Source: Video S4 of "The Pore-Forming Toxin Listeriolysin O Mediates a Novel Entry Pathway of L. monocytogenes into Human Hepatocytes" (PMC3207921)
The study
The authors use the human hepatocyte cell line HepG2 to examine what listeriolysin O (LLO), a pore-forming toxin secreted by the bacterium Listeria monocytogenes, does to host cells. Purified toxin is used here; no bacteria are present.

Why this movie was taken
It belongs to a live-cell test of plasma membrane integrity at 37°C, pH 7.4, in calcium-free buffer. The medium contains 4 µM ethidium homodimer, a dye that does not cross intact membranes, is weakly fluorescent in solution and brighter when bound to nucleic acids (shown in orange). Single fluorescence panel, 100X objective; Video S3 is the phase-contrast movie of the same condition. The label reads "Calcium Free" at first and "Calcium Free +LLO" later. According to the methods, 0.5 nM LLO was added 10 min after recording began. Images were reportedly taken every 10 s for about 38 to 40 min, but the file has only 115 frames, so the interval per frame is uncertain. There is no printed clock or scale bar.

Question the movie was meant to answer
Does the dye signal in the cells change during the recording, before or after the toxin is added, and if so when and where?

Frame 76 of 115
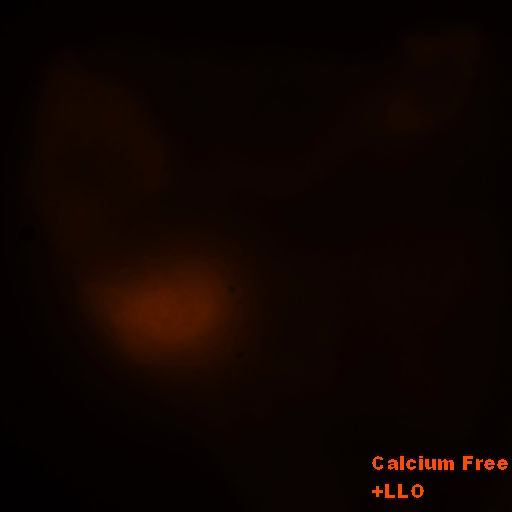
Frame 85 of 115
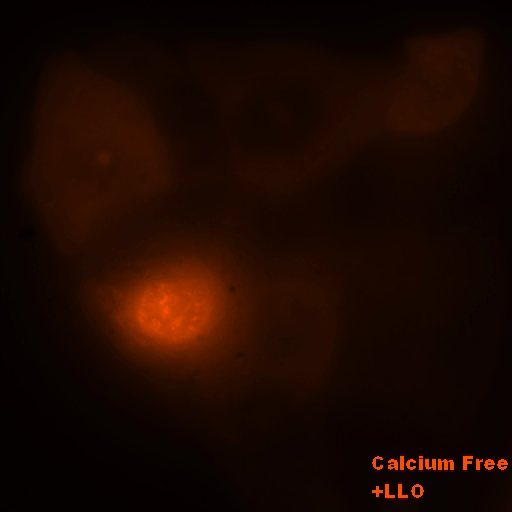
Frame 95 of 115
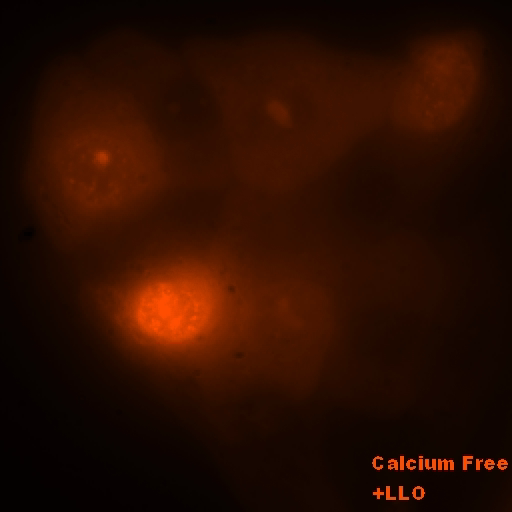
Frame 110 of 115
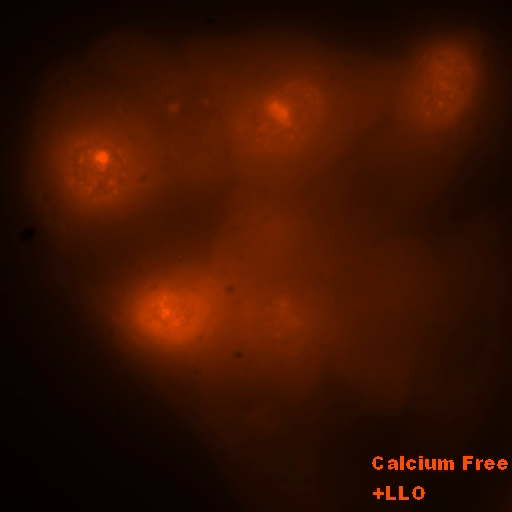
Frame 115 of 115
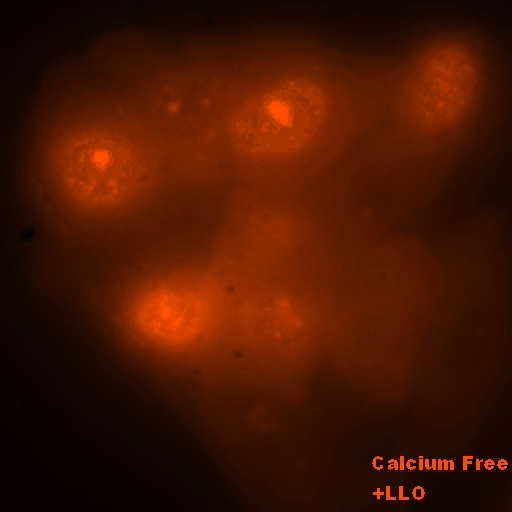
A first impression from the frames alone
Cytoplasmic dye signal fades or stalls as the nucleus of the same cell fills. Seen: at frames 79-88 the second cell is a filled polygon with a dim nucleus. By 101-115 its nucleus and nucleolus are bright, while the outer cytoplasm and its sharp outline have largely faded into the surrounding glow. The leading cell's outer cytoplasm (brightest at 69-72) and the body of the cell across the island (plain at 79-85) also become less distinct than their nuclei. Retained dye with continued entry should keep the cytoplasm at least level. Inference: nuclear DNA may compete dye off RNA, or RNA or RNA-protein particles may leave through large pores or be degraded. Loss of RNA through LLO-type pores would be the more novel reading. Contrast against neighbours' out-of-focus glow is a confounder.

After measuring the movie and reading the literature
Outer cytoplasm stops brightening as nucleus fills
In two of four toxin-perforated liver cells measured in one movie, the dye signal in the outer cytoplasm nearly stopped rising for about four minutes while the nucleus kept filling, but a true fade was not established and the cause, including any loss of RNA, is untested.

What cannot be tested comes first. This single movie has no RNA label, RNA assay, bleaching control or confocal section, so the cause of any cytoplasmic change is open.

What is seen is narrower than first written. I measured four cells. In two, the second cell and the cell across the island, the cytoplasm nearly stops brightening during frames 91-103 while the nucleus keeps filling. After removal of out-of-focus glow, cytoplasmic slopes drop to -0.14 to 0.37 of their earlier values in six regions, while the nuclei run at 1.29 and 1.16 times theirs. Halving the glow kernel or raising it by 30% leaves this pattern.

Two cells speak against a general rule. The upper-middle cell's nucleus fills while its cytoplasm keeps rising (0.94 and 0.53 of its earlier slope). The leading cell's cytoplasm falls 14%, but its nucleus falls 6% in the same frames; nor was its cytoplasm brightest at frames 69-72, since it doubled later.

A real fade is not established. The second cell's upper cytoplasm is 1.01 raw and 0.92 corrected at frame 103 relative to 91; its other three regions rise by 7-21%. Its outline looks weaker mainly because the surroundings brighten: at the free edges the inside-outside step is kept or grows while relative contrast falls. Its right border truly vanishes as the neighbour fills, and the leader's tip loses step height.

Imaging changes matter. Phase sharpness dips and recovers over similar frames, and after frame 109 even the slowest cell pixels gain about 14%, so the late rebound is poor evidence about biology. The toxin-free movie's off-field glow fades, but also moves. None of these common changes alone explains opposite courses of nucleus and cytoplasm within one cell.

The plainest reading is that cytoplasmic RNA approaches a slow-growth dye level before the nuclear DNA pool is filled. Competition by DNA, swelling, or some RNA loss could contribute; I give RNA loss about 8%.

The source paper shows this same field in Figure 5C at 28.5 and 38 min, with the redistribution visible, but Figure 5D and Figure S6 plot average intensity in the cells, and I found no compartment discussion in the text read. Figures S3 and S4 concern bead-treated cells. Of papers opened, none reported this time course in the passages read. What is left as new is a small descriptive point: 2 of 4 cells, one movie.

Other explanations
(1) Nuclear DNA drawing dye from cytoplasmic RNA: about 20%. For: stall coincides with steady nuclear filling in 2 cells. Against: the middle cell's nucleus fills while its cytoplasm also rises (0.94, 0.53); leader falls in both; bath dye can resupply (inference).
(2) RNA/RNP loss or degradation: about 8%. For: stall, 8% corrected dip in one region, leader dip 14%; swelling in S3. Against: no established fall in cells with rising nuclei, no RNA measure. My earlier argument that the late rebound contradicts RNA loss is weakened: a common step of about 14% or more may account for it.
(3) Swelling or thinning: about 12%. Phase shows lamella extension; not quantified.
(4) Imaging change (focus, lamp, bleaching) as main cause of the differential stall: about 10%. For: phase sharpness falls 19.0 to 17.0 (f92-107) and recovers to 18.0 (f115); common step after f109; leader's joint dip; S2 off-field glow falls 39.6 to 14.7 over f41-115, but its peak moves 18 px, so bleaching is not proven. Against: opposite behaviour of nucleus and cytoplasm within the second and across-island cells. These changes probably do explain part of the leader dip and late rebound.
Saturation: at most 0.08% of sampled pixels at or above 254; linearity of the 8-bit display is unknown.

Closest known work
Nearest: PMC3207921 (opened) - same cells and movie; redistribution visible in Fig 5C, not described or measured by compartment. Left as new: only the compartment time course (cytoplasm stalls in 2 of 4 cells).
PMC5509797 (opened, passages; membrane wounding/repair plate assay): propidium fluorescence on binding nucleic acids, 5-min readings, no compartments in passages read.
PMC6294780 (opened, passages; gasdermin pores, single-cell ethidium bromide/PI/Sytox entry): dye entry by molecular size, swelling, release of cytosolic proteins; no RNA loss or cytoplasmic dye stall in passages read.
PMC4802709, PMC3904830 (opened, passages): PI viability imaging, not this redistribution.
PMC1810561 (abstract only): ethidium homodimer as nuclear necrosis dye.
The 'known kind' is ethidium-type dye staining both RNA and DNA: established knowledge, not shown by a paper opened here. Ten title/abstract searches are a weak negative.

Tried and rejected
Full-resolution glow removal returned nothing; rerun at quarter resolution. Global fluorescence registration rejected as a drift measure (content dominates, dark spot fixed to the optics); phase patches and nucleolus centroid give at most about 3 px from f79 on. Sigmoid edge fits jump between nuclear and cell edges and suggested the across-island upper edge halves; fixed inside-outside pairs show it kept (30 at f91, 38 at f115), so I do not rely on either for that edge. Synthetic check used the same kernel for blur and correction, so it tests arithmetic, not kernel error; hence the 0.5x/1.3x runs. Withdrawn from my first draft: that the late rebound argues strongly against RNA loss, and that the finding is simply an artefact.

